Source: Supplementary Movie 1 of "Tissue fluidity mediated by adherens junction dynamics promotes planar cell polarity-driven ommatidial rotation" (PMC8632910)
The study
The authors film the developing Drosophila eye in living pupae, track cell outlines, and ask what drives ommatidial rotation, the turning of groups of photoreceptor cells within the surrounding epithelium. They compare control eyes with eyes that have altered levels of the kinase Nemo.

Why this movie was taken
It is the overview of the live imaging method, apparently in control tissue (the genotype is not stated for this file). E-cadherin::GFP, from a knock-in line, marks the adherens junctions and so outlines the cells near their apical surface; it is shown in white on black, in a single panel. The field includes the morphogenetic furrow, the front that crosses the eye tissue, and the region posterior to it, with ommatidial pre-clusters separated by interommatidial cells. Confocal stacks of 10-12 planes spanning 7-8 µm were taken as tiles along the furrow at about 22 °C, one frame every 10 min. The red clock (h:min) runs from 00:00 to 06:00. No scale bar is visible, and the orientation is not stated.

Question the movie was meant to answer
How do the furrow, the pre-clusters and the cells around them behave over several hours in the living eye?

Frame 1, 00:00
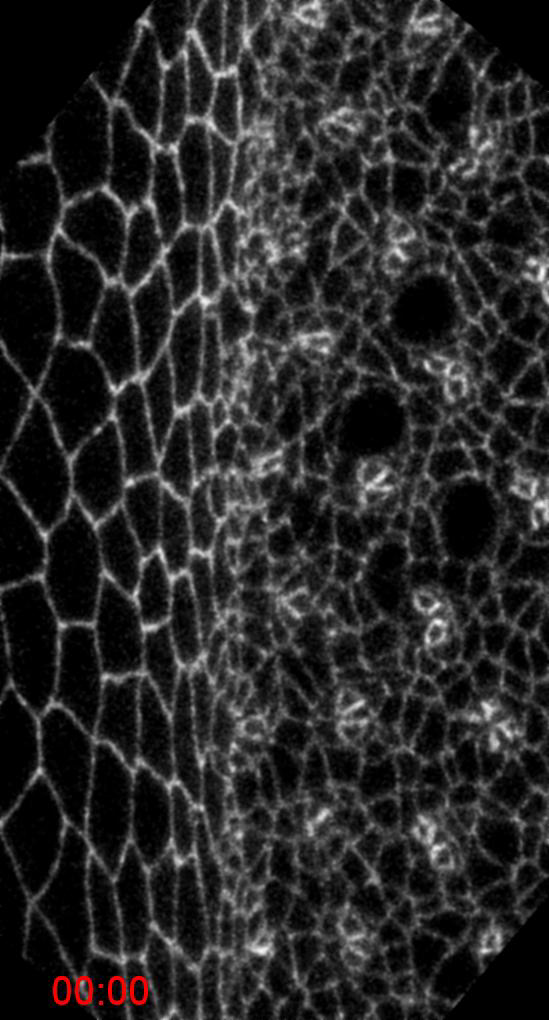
The developing eye is an epithelium patterned by a moving front, the morphogenetic furrow, where cells constrict apically and founder photoreceptors are chosen. In the fly eye generally, R8 is specified first and recruits R2/R5 and R3/R4 into a five-cell pre-cluster, while most remaining cells re-enter the cell cycle in the second mitotic wave. The clusters later rotate toward 90°, in opposite directions in the dorsal and ventral halves, under planar polarity signalling and Nemo. A rotating cluster stays joined to its neighbours by E-cadherin junctions, so those junctions must remodel. This movie asks how furrow, clusters and surrounding cells move together.

Here the tissue is already a sequence of stages. Large cells, presumably anterior, become narrow and elongated parallel to the front, then give way abruptly to a band of crowded, tiny apices, the likely furrow. Behind it, groups with strong E-cadherin are irregular near the front and become spaced pairs of compact rings farther back, suggesting that clusters mature with distance. Dimmer-edged interommatidial cells separate them. Among these, several much larger, rounded apices are probably cells rounding for mitosis; division would confirm that. One frame cannot show rotation, and cell identities within clusters remain unassigned.

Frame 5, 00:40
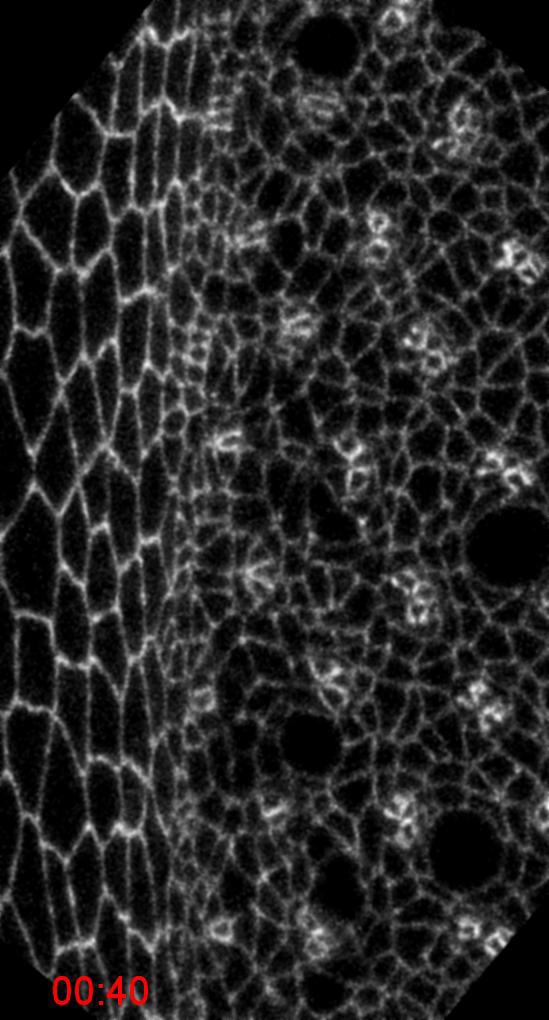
The furrow is moving forward, and the tissue it leaves behind is organising into clusters while other cells divide. Cells ahead of it narrow further, and the band of tiny apices shifts anteriorly by more than the overall drift of the clusters. A new knot of small, E-cadherin-rich cells becomes distinct within the furrow, and cells just behind it now show broader apices, probably as constriction relaxes, although sharper focus may exaggerate this. An older, irregular group behind the furrow resolves into two compact rings, supporting maturation with distance.

The large rounded apices are short-lived: all those present at the start are gone and others have appeared, most lasting only a frame or two. Some are followed by adjacent dark pairs, probably daughters. This strengthens the mitosis reading and fits the second mitotic wave, though 10-min sampling misses cytokinesis. More posterior pairs lie more obliquely, but 40 min does not establish rotation of individual clusters.

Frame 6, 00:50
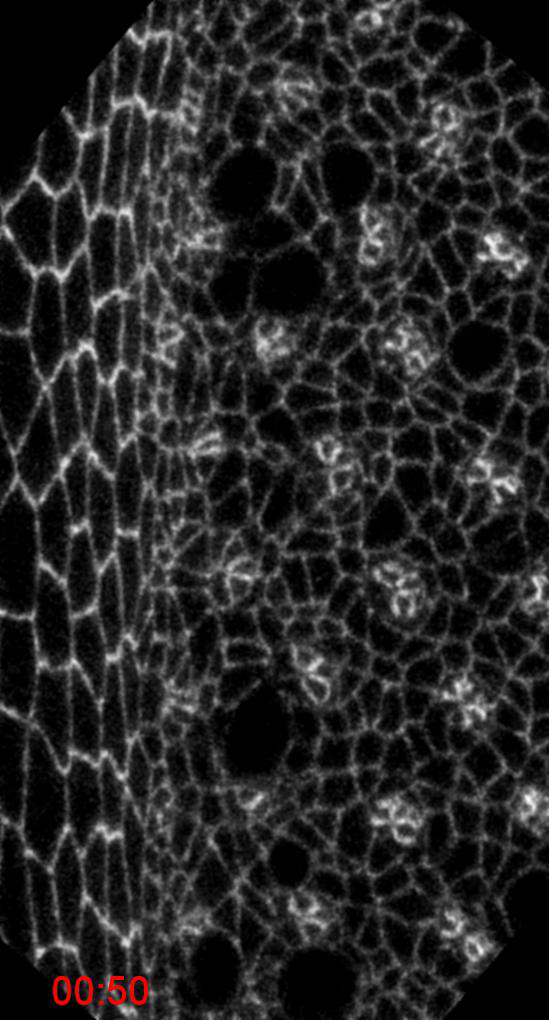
Mitotic rounding is now strong enough to push on its surroundings. Behind the furrow, four large apices appear close together where cells were ordinary-sized 10 min earlier, and the clusters on either side of them have moved apart: the younger one moves forward more than its neighbours, the older one hardly at all, while clusters in a nearby row without rounded cells keep their spacing. Cells entering mitosis generally raise cortical tension and internal pressure, so they probably act as transient wedges in the surrounding epithelium. Such local jostling could easily be mistaken for patterning movement or early rotation. Several earlier rounded cells have already shrunk back or been replaced by smaller apices, consistent with division.

At the furrow, the knot of tiny rings has condensed into a curved group with brighter E-cadherin, and the next group behind it is becoming ring-like, so junctions are probably being remodelled as pre-clusters assemble. Much of the forward shift is shared by the whole field and is not furrow progress.

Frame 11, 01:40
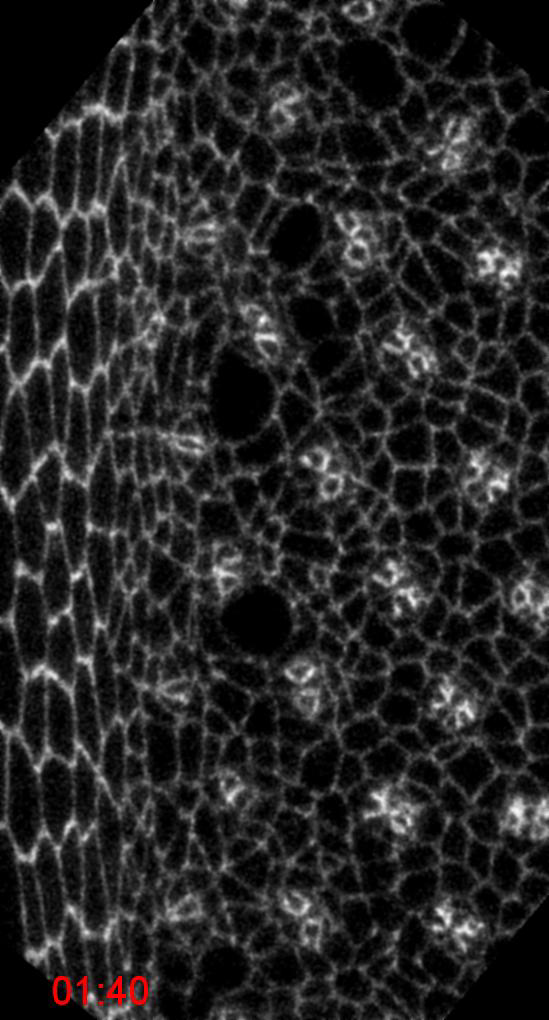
The furrow keeps advancing while a pre-cluster behind it reorganises its junctions. The oldest clusters have barely moved, yet the border between elongated anterior cells and tiny apices has shifted clearly forward, so this is real progress through the tissue. Cells ahead have narrowed further, and those behind have regained area, probably as constriction relaxes.

One compact rosette just behind the furrow opens into paired, E-cadherin-rich rings, mostly between 01:10 and 01:30, giving direct evidence for the maturation inferred earlier from position. The pair becomes oblique only at 01:40, as a neighbouring cell rounds up, so the tilt may be a push rather than rotation. More posterior pairs show no clear net turn.

The four rounded cells are gone by 01:10, leaving smaller apices, and the clusters flanking them draw back together, then part slightly as another cell rounds between them. This supports mitotic wedging and suggests that the epithelium recovers much of its spacing after division.

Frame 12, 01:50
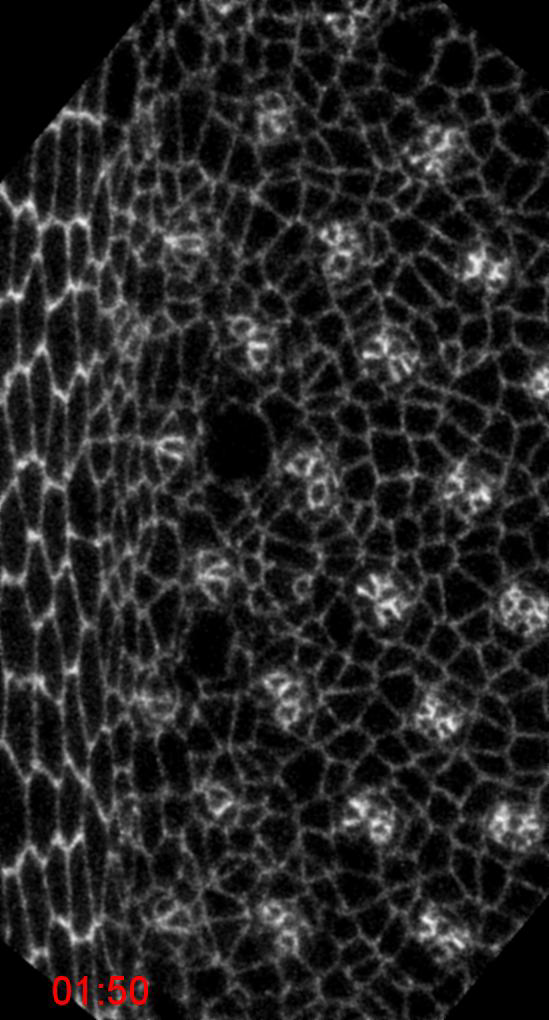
The epithelium is absorbing a rapid turnover of rounded, presumably mitotic cells without losing its cluster spacing. Several large apices between the younger clusters give way to ordinary-sized ones within these 10 min, as expected if the cells divided and their daughters rejoined the junctional network. Two large apices still lie behind the furrow, but offset from the earlier ones relative to nearby clusters, so these may be neighbours newly rounding up. Flanking clusters keep almost the same separation, so not every rounding event visibly wedges them apart.

The oblique pair near these cells keeps its tilt after neighbouring rounded cells disappear. That weakens the suggestion of a purely transient push, but one frame cannot establish rotation. Another young pair, previously two separated rings, now shows E-cadherin-rich contacts bridging them, probably from junction remodelling, though a focal shift could contribute. Older clusters retain their orientation, and most of their movement is shared drift; the furrow border shows no clear further advance beyond it.

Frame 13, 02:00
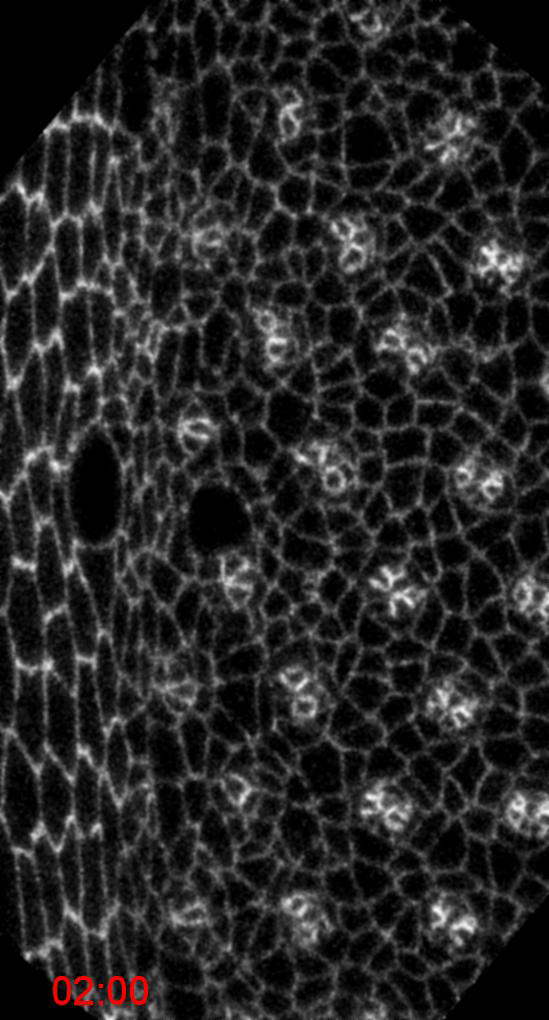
A cell ahead of the furrow has now swollen into a large, smooth apex among narrow, elongated neighbours, so rounding is not confined to the tissue behind it. It is probably entering mitosis, as anterior eye cells generally still proliferate before arresting in G1 near the furrow. Its oval outline, long axis parallel to the furrow, suggests that rounding is incomplete or resisted by stretched neighbours.

Behind the furrow, both earlier rounded cells have given way to ordinary-sized apices, while another has swollen between two young clusters. These clusters have moved apart beyond the shared posterior drift, again fitting transient wedging.

A young oblique pair beside one of the vanished rounded cells now stands more upright. If this small reversal persists, its earlier tilt was partly jostling, which tempers my last doubt about a push. Junctions in a few clusters look rearranged into clearer rings, though focus may contribute. The whole field drifts posteriorly together, so this is not furrow retreat.

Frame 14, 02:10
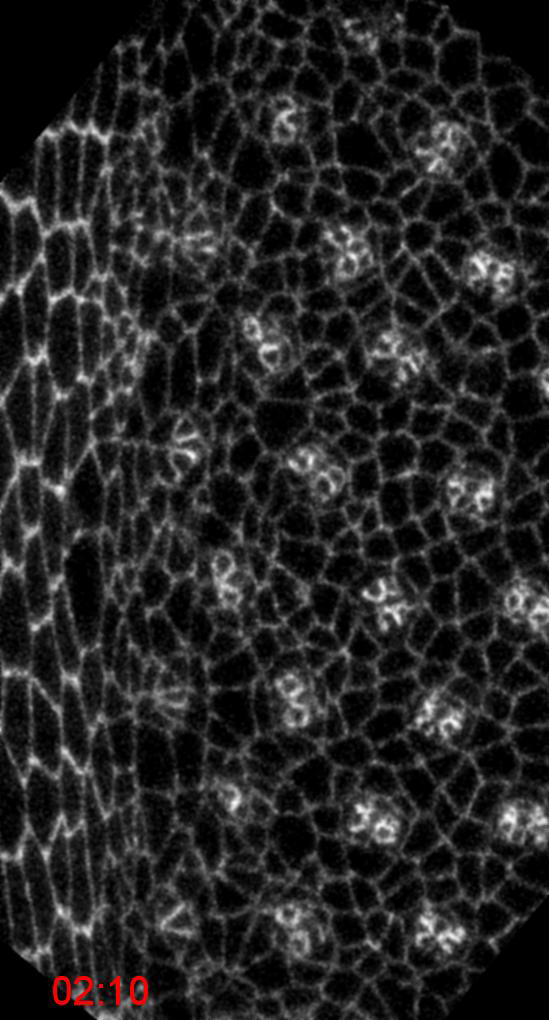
The cell that rounded up ahead of the furrow has collapsed back within 10 min: where its large oval apex stood lies a much smaller, tapered one, as expected if it divided or is leaving mitosis. Its daughters cannot be picked out. The large dark apex now directly beside it along the furrow lies mostly outside the old oval, so it is a neighbour beginning to swell, probably entering mitosis next. Two cells in successive stages could easily be mistaken for one division along the stretched axis.

Behind the furrow, the rounded cell has also gone, replaced by ordinary-sized apices. The young clusters on either side have drawn together beyond the shared drift, so the wedging was again reversible.

One of these clusters has opened from a compact rosette with closely apposed E-cadherin-rich contacts into two separated cells, and the other now shows clearer paired rings. Their junctions are probably remodelling, perhaps helped by release of the squeeze between them. Older clusters show no clear turn in this step, and the furrow border no clear advance.

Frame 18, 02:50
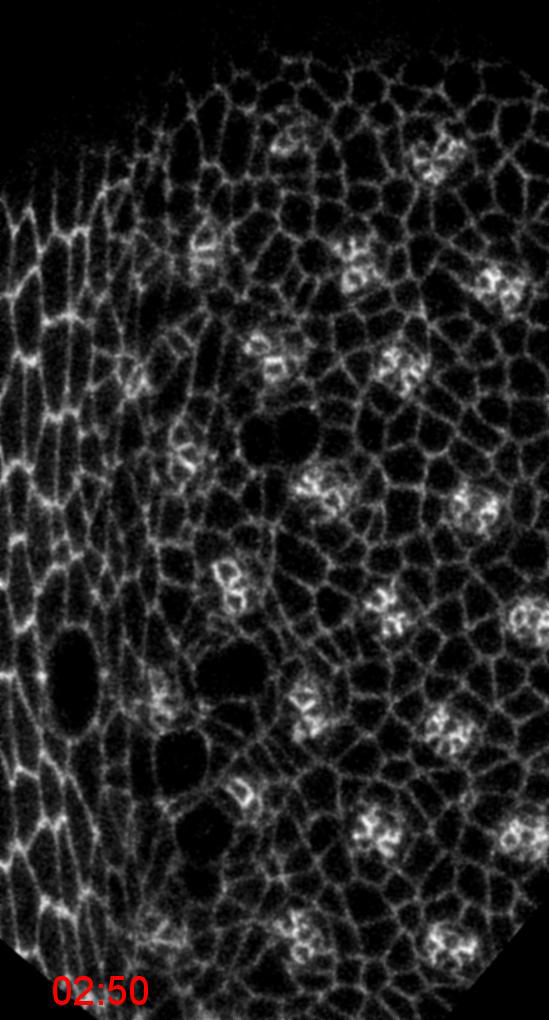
Mitosis comes in a burst on both sides of the furrow, and division itself is now nearly caught. Between the younger clusters, one cell that has been rounded since about 02:30 becomes elongated and pinched at 02:40, then ordinary-sized apices by 02:50. Another, round at 02:40, is now a two-lobed pair, probably in or just after cytokinesis. Several more cells now round up close together, and a young cluster beside them has shifted forward while the next older one has not, consistent with wedging.

Ahead of the furrow, the cell that was swelling at 02:10 is a full oval at 02:20 and gone by 02:30, and a different cell rounds at 02:50.

In the furrow, a knot condenses into small E-cadherin-rich rings, probably a new pre-cluster, and a compact cluster farther back opens into a clear ring. Older clusters show no convincing turn over these 40 min, but most now lean further from the furrow axis than they did at the start, so a slow turn may be accumulating that short intervals hide.

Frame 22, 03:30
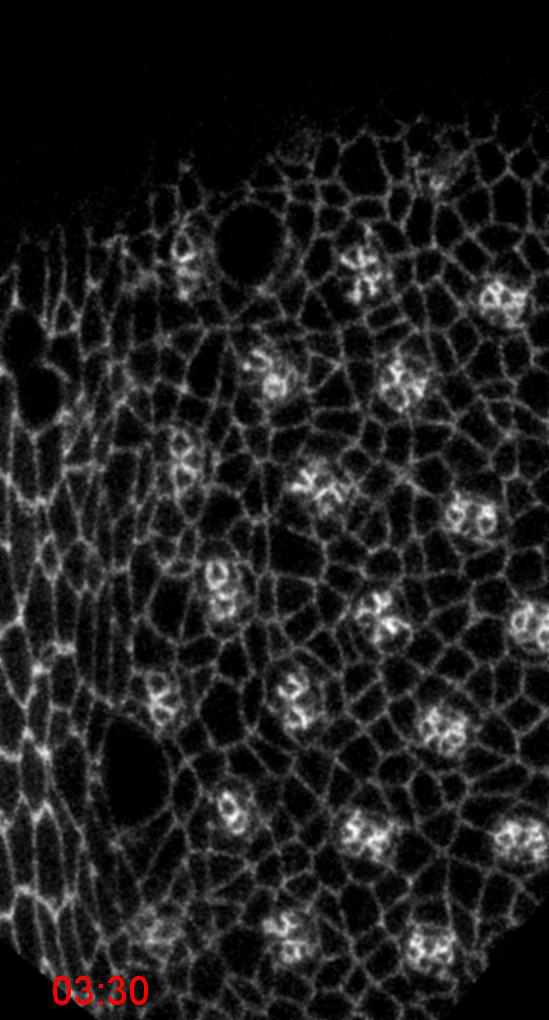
The tissue behind the furrow is finishing its mitotic burst as the young clusters settle into ordered pairs. One cell rounded at 02:50 is two-lobed at 03:00 and two ordinary apices by 03:10, so division there is now close to certain. The other crowded rounded cells also disappear, and an oblique young pair straightens, again suggesting that part of its tilt was jostling.

Ahead of the furrow, an oval cell seen at 03:20 becomes two lobes stacked parallel to the furrow, giving the clearest evidence yet of division along the stretched axis. Elsewhere an oval vanishes between 03:20 and 03:30 as a cell slightly more posterior swells; it would be easy to mistake these two cells for one that moved.

One irregular pre-cluster resolves into stacked E-cadherin-rich rings, mainly after 03:10, and another opens similarly, continuing junction maturation. The small knot within the furrow instead fades, so my earlier call of a new pre-cluster there is less secure, though focus may explain it. Anterior cells narrow further as the furrow advances modestly; older clusters show no decisive turn.

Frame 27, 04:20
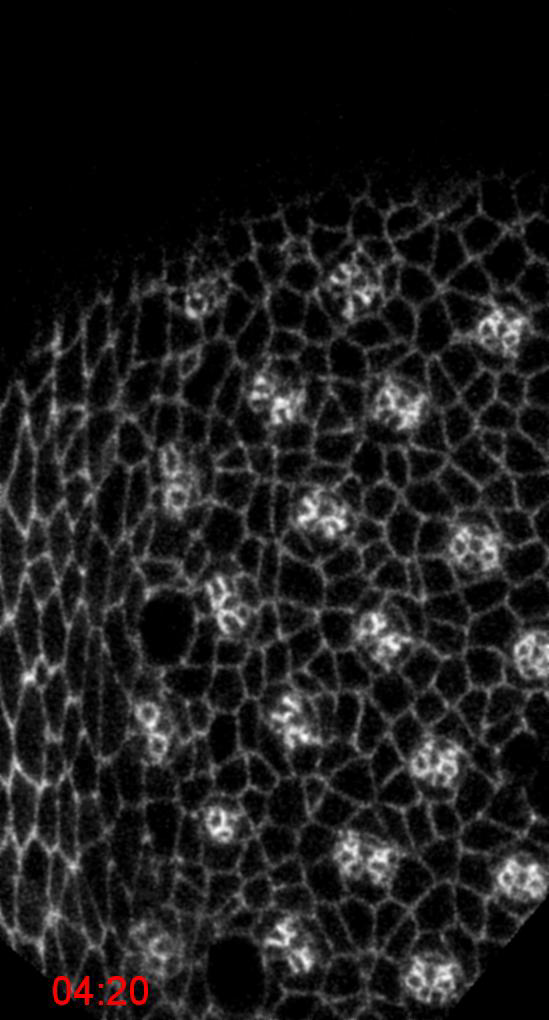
The older clusters are now both growing and turning while mitosis continues around them. An older cluster, irregular and oblique at 03:30, becomes two E-cadherin-rich lobes side by side across the anterior-posterior axis, clearest around 04:00-04:10, and the bright axes of the tracked older clusters all shift in the same sense, by about 6° on average in 50 min. Ommatidial rotation explains a shared direction better than random jostling. Cells joining the clusters may add to the change, because in the fly eye R1/R6 and then R7 are recruited after the five-cell stage, and these clusters show more rings than before. A younger two-ring cluster instead becomes compact.

Ahead of the furrow, an elongated oval at 03:40 becomes two lobes stacked along the same axis at 03:50, again supporting division along the stretch. Behind it, rounded cells at 03:40 and 04:10 are gone in the next frames, and others have rounded by 04:20.

One young pair becomes oblique and keeps its tilt from 03:50 to 04:10, with no large rounded cell beside it, so a continuing mitotic push is unlikely. A neighbouring pair wavers between oblique and upright, a reminder that single-frame angles mislead. The furrow shows no clear advance beyond shared drift.

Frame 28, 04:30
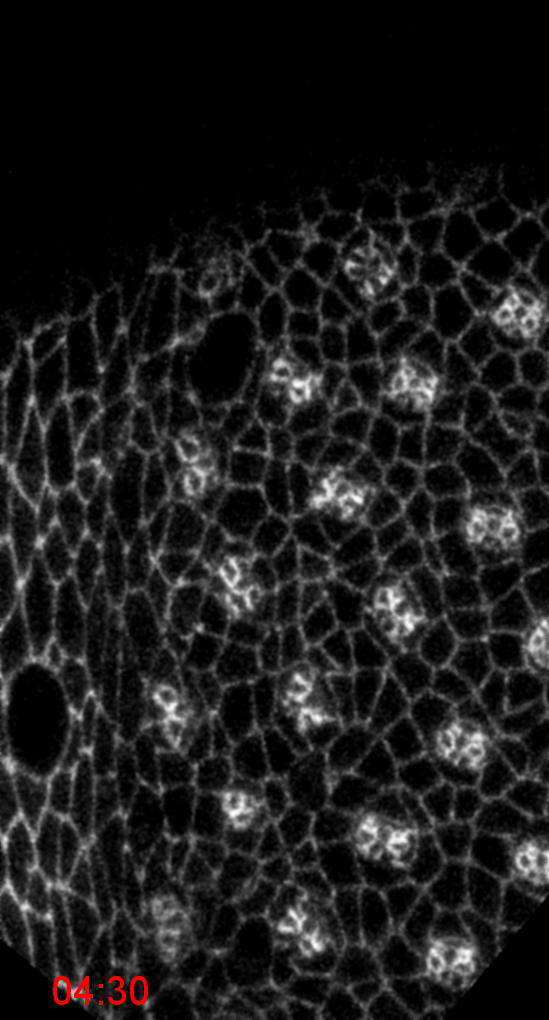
The epithelium keeps replacing one set of mitotic cells with another while its clusters hold their positions. Behind the furrow, the large rounded cell between two young pairs has given way to ordinary-sized apices within 10 min, probably after dividing, and the other large apex has shrunk. Two cells have rounded in their place. One, near the youngest clusters, was narrow and elongated at 04:20. The other lies ahead of the furrow, and its oval apex is still drawn out parallel to the furrow like its stretched neighbours. The pairs flanking the vanished cell keep almost the same spacing, so wedging is not inevitable; neighbours may absorb the area change by deforming or relaxing.

In one cluster, a zigzag of E-cadherin-rich contacts separates into a ring and a bright bar, while the two-lobed cluster diagonally behind it becomes a tighter, many-ringed rosette. Both keep their tilt, so junctions are being remodelled here without evident rotation. The drift is shared, with no clear furrow advance.

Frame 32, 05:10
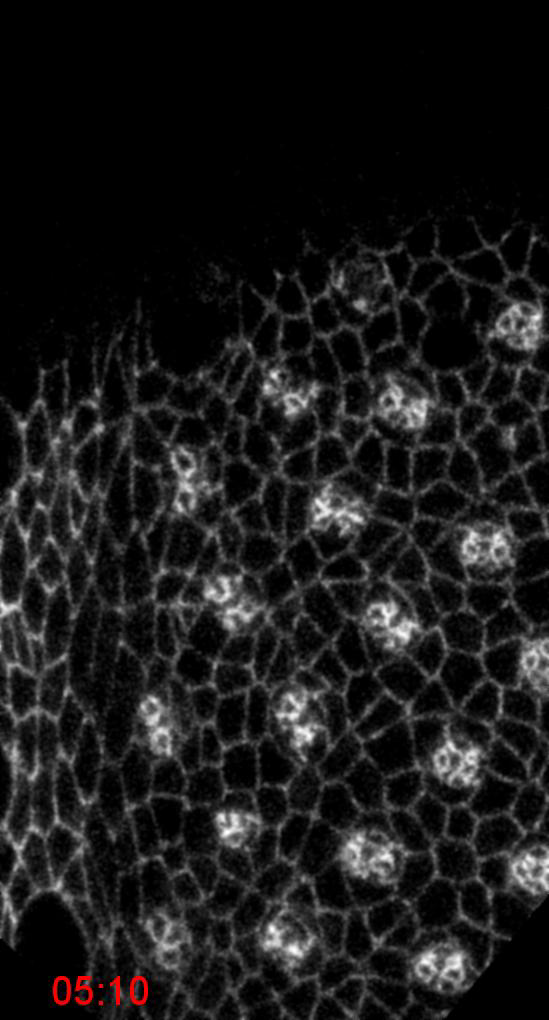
The epithelium passes through another burst of mitosis on both sides of the furrow, then closes up again. Between two young clusters, an ordinary cell swells into a smooth round apex at 04:50 and becomes two smaller adjacent apices by 05:00, probably daughters. The flanking clusters part by roughly a tenth to a fifth of their spacing as it rounds, are still apart at 05:00 and draw closer by 05:10. Recovery thus lags the shrinkage, as expected if neighbours relax gradually.

Ahead of the furrow, the 04:30 oval is gone by 04:40, while a separate elongated cell has swollen just beyond it. Another large apex gives way to two stacked parallel to the furrow at 05:00, consistent with division along the stretched axis, though its shifting position makes identity uncertain. A cell beside an older cluster also rounds at 05:00, so division reaches farther back.

By 05:10 anterior cells are narrower and the furrow border has moved slightly beyond cluster drift. The older clusters go on turning: most shift their bright axis a few degrees further in the shared sense. One two-lobed cluster becomes a compact rosette of several rings, probably as further photoreceptors join.

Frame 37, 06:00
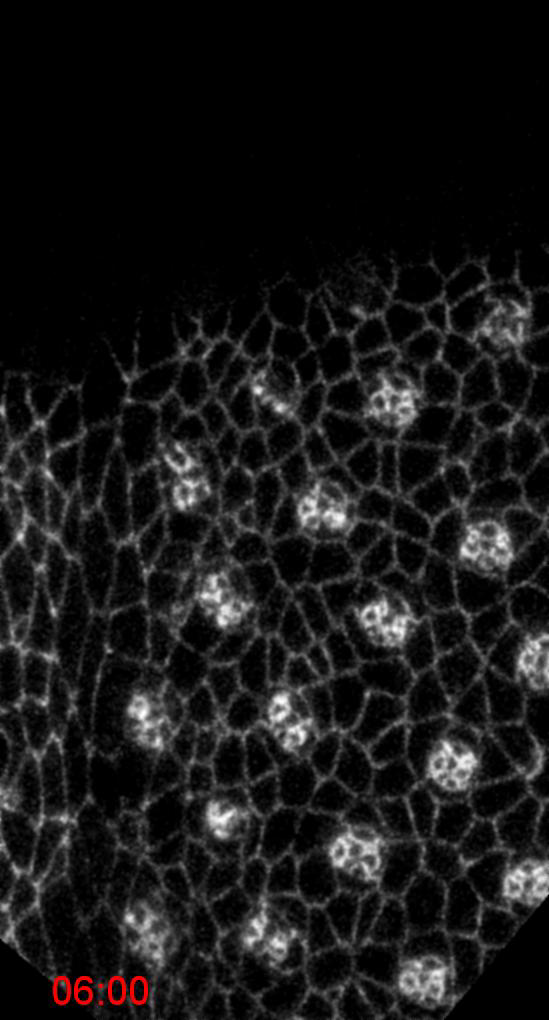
The tissue behind the furrow keeps turning over mitotic cells while its older clusters complete a substantial turn. A cell among the older clusters rounds up at 05:30, enlarges by 05:40 and is replaced by ordinary apices by 05:50. Another swells between two young clusters at 05:50 and is gone by 06:00; those clusters part by about a seventh of their spacing, then return, so wedging is brief.

The border of bright, narrow anterior cells holds its distance from the youngest clusters, so the furrow makes no clear advance here.

One zigzag cluster resolves into two stacked E-cadherin-rich rings, while an older two-lobed one becomes a many-ringed rosette, probably by adding cells. The young pair beside the 05:50 mitosis begins to lean before that cell rounds, so mitotic pushing is an insufficient explanation. Since the start, the bright axes of the older clusters have turned by roughly 35-40° on average, nearly all in the same sense, while the cluster lattice as a whole turned only about 4° and the other way. That is ommatidial rotation, although newly joined cells probably exaggerate the angle in the oldest rosettes.

